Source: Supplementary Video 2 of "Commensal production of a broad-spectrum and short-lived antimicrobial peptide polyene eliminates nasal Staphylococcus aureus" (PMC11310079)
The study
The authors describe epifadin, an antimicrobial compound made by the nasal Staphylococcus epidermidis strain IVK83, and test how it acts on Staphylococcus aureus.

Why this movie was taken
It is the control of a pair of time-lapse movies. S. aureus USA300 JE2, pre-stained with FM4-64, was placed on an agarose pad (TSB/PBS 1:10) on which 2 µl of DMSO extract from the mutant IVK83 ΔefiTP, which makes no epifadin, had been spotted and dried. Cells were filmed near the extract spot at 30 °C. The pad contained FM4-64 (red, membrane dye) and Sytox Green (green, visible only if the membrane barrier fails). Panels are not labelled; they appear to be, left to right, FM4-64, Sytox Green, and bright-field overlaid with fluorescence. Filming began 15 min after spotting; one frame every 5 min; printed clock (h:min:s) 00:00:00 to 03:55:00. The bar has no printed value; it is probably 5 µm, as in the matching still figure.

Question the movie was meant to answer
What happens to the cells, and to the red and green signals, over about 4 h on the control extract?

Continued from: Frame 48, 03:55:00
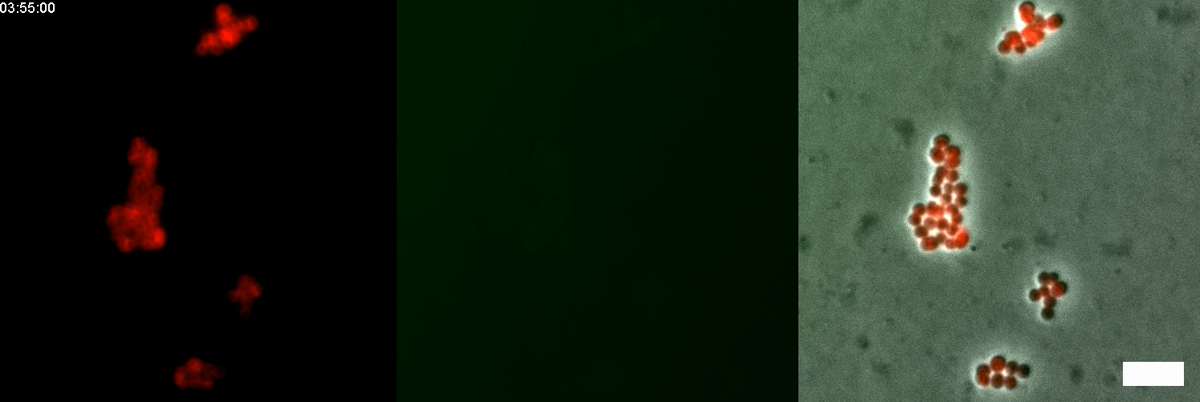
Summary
*S. aureus* grows by enlarging, building a septum across each coccus and splitting the wall over it; daughters usually stay attached, and turning division planes make clusters. On the control extract no coccus split for the first 30 minutes, but some already carried septa, and all groups enlarged by roughly 15 to 20 percent, so there was no long lag in growth. The first pair became four cells between 30 and 40 minutes, the uppermost group's large coccus split by 65, and the lowest pair became four between 55 and 70; these splits may have finished septa begun before filming. A cell born on the pad divided again by 115 minutes, and cells of the first quartet did so by 125 to 130, after 85 to 95 minutes, showing complete cycles there. The lone pair first divided only around 145 minutes. Near 155 minutes the first group opened into a hook, and during a burst of about ten splits between 180 and 195 its offspring joined the neighbouring cluster as one microcolony. Division continued to 235 minutes, taking 13 cocci to about 45 to 50. FM4-64 marked membranes and probable septa, while Sytox stayed excluded.

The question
The cells survive, grow and divide on the control extract, with no visible lysis. FM4-64 stays with cells and outlines membranes and septa; it is stronger in cells by 02:00 than at the start, but its shared swings accompany changes in sharpness and probably reflect focus, so intensity does not measure membrane growth. Sytox never gives bright DNA staining. Its panel brightens slowly over four hours, but as a haze over cell-free agarose too, with cells barely above it. The movie answers this clearly for this field: compare 00:00 and 00:15 with 02:00, 03:00 and 03:55. It only partly excludes mild inhibition, because there is no extract-free pad. It contains no Sytox-positive cell of its own, but in the paired epifadin movie cells turn brightly Sytox-positive from the first five minutes and lose FM4-64, so the dye combination can report barrier failure; what epifadin does must be judged there.

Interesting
1. Some large, FM4-64-rich cocci, in the uppermost group and at the cluster's lower edge, seem to divide little. Many carry FM4-64 lines, so they may have built septa but not split the wall, or lie stacked with daughters out of focus. They were rich in dye from the start, so their brightness is not evidence of slow growth alone. Confidence is low, because depth could mimic this. Tracking lineages in z-stacks, with and without FM4-64 and with a wall pulse label, would test it.

2. Sister cells drift far out of step: two cluster sisters took about 55 and 110 minutes, and in the first quartet cycles ran from 85 to 95 up to about 150. A septal line visible for over an hour before one late split, and daughters that divide again within about 20 minutes, suggest that the timing of wall splitting varies, not only growth. In strain JE2, the amidase Sle1 is known to set the onset of splitting (PMC7187620). Confidence is moderate, limited by crowding. A fluorescent FtsZ and a wall label, imaged every minute, would separate the two.

3. The hook shows that attached daughters can swing apart without separating fully. Crowding force and local wall hydrolysis probably act together. The movement is clear, the cause a guess. Mutants lacking hydrolases such as Atl or Sle1, on pads of different stiffness, would test it.

